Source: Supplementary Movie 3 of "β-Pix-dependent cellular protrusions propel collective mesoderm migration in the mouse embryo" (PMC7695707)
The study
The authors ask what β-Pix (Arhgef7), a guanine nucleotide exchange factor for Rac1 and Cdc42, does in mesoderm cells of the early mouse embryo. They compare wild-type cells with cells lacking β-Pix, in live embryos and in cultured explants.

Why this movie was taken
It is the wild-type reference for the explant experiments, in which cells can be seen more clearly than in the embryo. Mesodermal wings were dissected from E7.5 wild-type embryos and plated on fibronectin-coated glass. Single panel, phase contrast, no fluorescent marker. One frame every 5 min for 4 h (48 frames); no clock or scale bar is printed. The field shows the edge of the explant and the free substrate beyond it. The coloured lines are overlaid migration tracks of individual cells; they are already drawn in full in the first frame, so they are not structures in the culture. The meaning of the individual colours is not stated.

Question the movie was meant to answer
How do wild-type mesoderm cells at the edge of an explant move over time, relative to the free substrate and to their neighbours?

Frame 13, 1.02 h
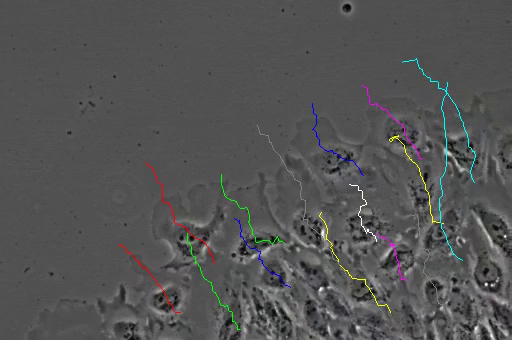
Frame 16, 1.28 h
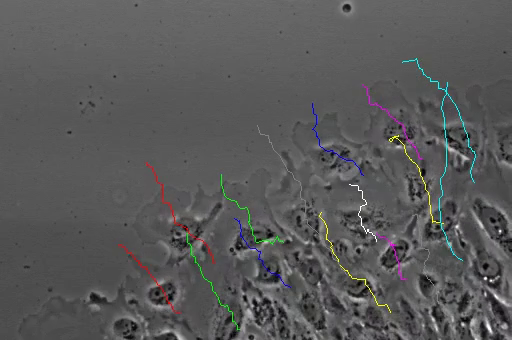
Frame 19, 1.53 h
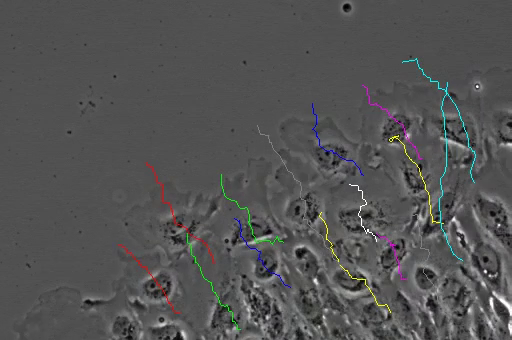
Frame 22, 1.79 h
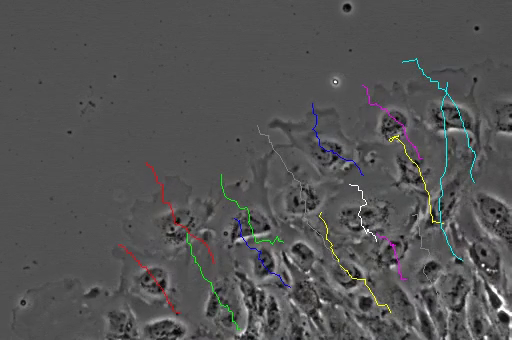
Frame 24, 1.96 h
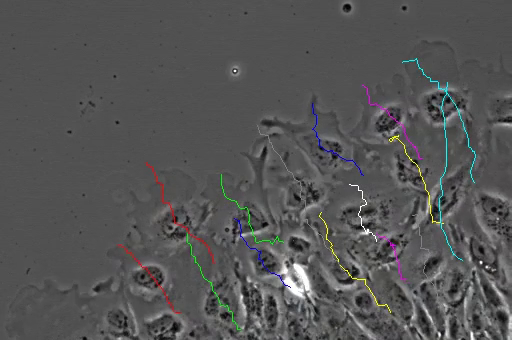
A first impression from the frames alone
A follower goes farther and straighter than its leader, reaches ground the leader held earlier, and enters beside it as the leader veers sideways. Seen: the follower's track is longer and straighter than the front cell's and ends on the front cell's earlier path, roughly where that cell's body lay near 2.0-2.1 h. From about 3.4 h the follower shortens, releases a taut rear and keeps advancing. Over the same period the front cell slides sideways and folds its sheet into an arm. A narrow granular column stays in the lane behind, possibly a tail or a third cell in file. Established: migrating cells can follow deposited matrix, membrane tracks or aligned fibres, and contact can repolarise cells. Inference: the leader may leave a favourable trail, and the follower's arrival may help turn it. Chance parallel movement toward free space is the main alternative.

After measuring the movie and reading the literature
A rear cell catches up beside its leader
In a spreading piece of mouse embryo mesoderm, one second-row cell outran the cell ahead of it and drew up beside it as that cell slid sideways, but this one pair cannot show that a trail or a push was the cause.

What cannot be tested comes first: this is 1 pair in 1 wild-type field, first contact is hidden by overlapping thin sheets, and no substrate label exists. Neither a trail nor a push can be shown.

The event is real. A second-row cell near the right margin covers 179 px net against its leader's 140, the longest of 13 coloured tracks, and crosses the leader's path. It releases its rear in frames 39-43 and bursts forward, trailing strands. In frames 39-48 the leader slides sideways at 155 degrees. There is no stage drift.

Its straightness is ordinary: 6 of 12 other tracks are straighter. It also did not copy the leader. All 12 other tracks head 115-133 degrees and it heads 95, joining the leader's path only from frame 28 or so.

For a trail, the evidence is mixed and mostly negative. The follower is faster on the leader's earlier path (4.14 against 2.88 px per frame), but of 4 cells that come within 15 px of another tracked cell's path it is the only clear case; 2 barely change and 1 slows. A fifth, the gray cell, reaches the front at 3.91 px per frame without coming within 34 px of any tracked path. The follower's late burst goes with rear release, which may be enough.

For an effect on the leader, the evidence is better than I first judged. The leader's earlier shift, frames 19-28, was at 124 degrees and so was normal advance, not a turn. Its only sideways window falls during the follower's burst, and follower advance tracks leader leftward speed (r = 0.49, above all circular shifts); none of the other 9 tracked cells shows this. Against it, the lag is zero, nuclei stay at least 70 px apart, 2 of 9 other cells also move sideways at some time, and a right-hand neighbour moves in as well.

I favour ordinary spreading with unequal speeds, about 65 percent, with a contact effect or shared release at about 25 percent. The source draws both tracks in Fig. 3a without discussing them, and says wild-type explant cells moved without significant neighbour exchange. Replacement of front cells from behind is known in cranial neural crest, and paired movement after collision in mouse mesoderm. What is left as new is a single timed coincidence of low interest until repeated.

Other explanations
(a) Leader leaves a favourable trail: about 10 percent. For: 1 of 4 entering cells (the follower) is clearly faster on the path; footprints are established in other cells. Against: 2 of 4 little changed, 1 of 4 slower; the follower had begun to speed up at 3.2-3.9 px/frame in frames 21-27, before entry, and dipped to 2.3-2.7 in frames 30-35 just after it; the late burst accompanies rear release. Ground used before the movie or by untracked cells is unknown.
(b) The follower's arrival turns the leader (contact effect), or both respond to a shared mechanical release: about 25 percent. For: follower's upward speed and leader's leftward speed correlate, r = 0.49, exceeded by none of the circular shifts; the same test on the other 9 tracked cells gives r from -0.41 to 0.14, so 1 of 10 cells shows it. The leader's only sideways window (heading >=150 deg over 9 frames) falls at frames 38-48, during the follower's burst. Against: peak at zero lag, no order; neighbours close at 70 px or more between nuclei; 2 of 9 other cells (blue top, green top) also have sideways windows, and neither was shown to have an arriving follower; a right-hand neighbour moves in at frames 38-43. One pair, short autocorrelated series. First contact could not be dated because thin sheets overlap.
(c) Leader tows the follower: under 5 percent; the leader slows to 1.65 px/frame in frames 29-41 while the follower does 3.59.
(d) Tracking swap or drift: under 5 percent for frames 17-48; before that two nuclei lie close together.
These can overlap; figures need not add to 100.

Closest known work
Nearest: PMC4893160 (opened): in chick and zebrafish cranial neural crest, front cells are constantly replaced by cells from behind (only 3 of 17 front-quartile chick cells kept the lead). Same: a rear cell comes up to the front. Differs: other cell type, in vivo, no linked sideways move of the leader. PMC6450669 (opened): mouse embryo mesoderm; 16 of 24 colliding pairs stayed attached and pairs took parallel paths; leaders could not be assessed. PMC8257581 (opened): MDCK footprints of fibronectin and laminin aid later migration. PMC10198726 (opened): leader neural crest remodelling fibronectin for followers. PMC7213982 (opened): contact following in Dictyostelium. PMC3704669 (opened): mouse mesoderm cells reported to migrate as individuals; no pair analysis in the passages read. PMC9129880 seen in search only. Left as new: one coincidence in a mouse mesoderm explant between a follower's burst and its leader's sideways slide, cause untested.

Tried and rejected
Straightness as special: rejected, 6 of 12 other tracks straighter. Leader's frames 19-28 shift as an earlier turn that refutes the contact idea: withdrawn; its heading was 124 deg, the field norm. 'No speed step on entry': withdrawn; the follower is faster on the path, 4.14 against 2.88 px/frame, though only 1 of 4 entering cells shows this clearly. Lag correlation to find who moves first: zero lag, no order. Kymograph to date first contact: sheet edges not resolved. Drift: rejected. Mutant movie as control: viewed, not tracked.

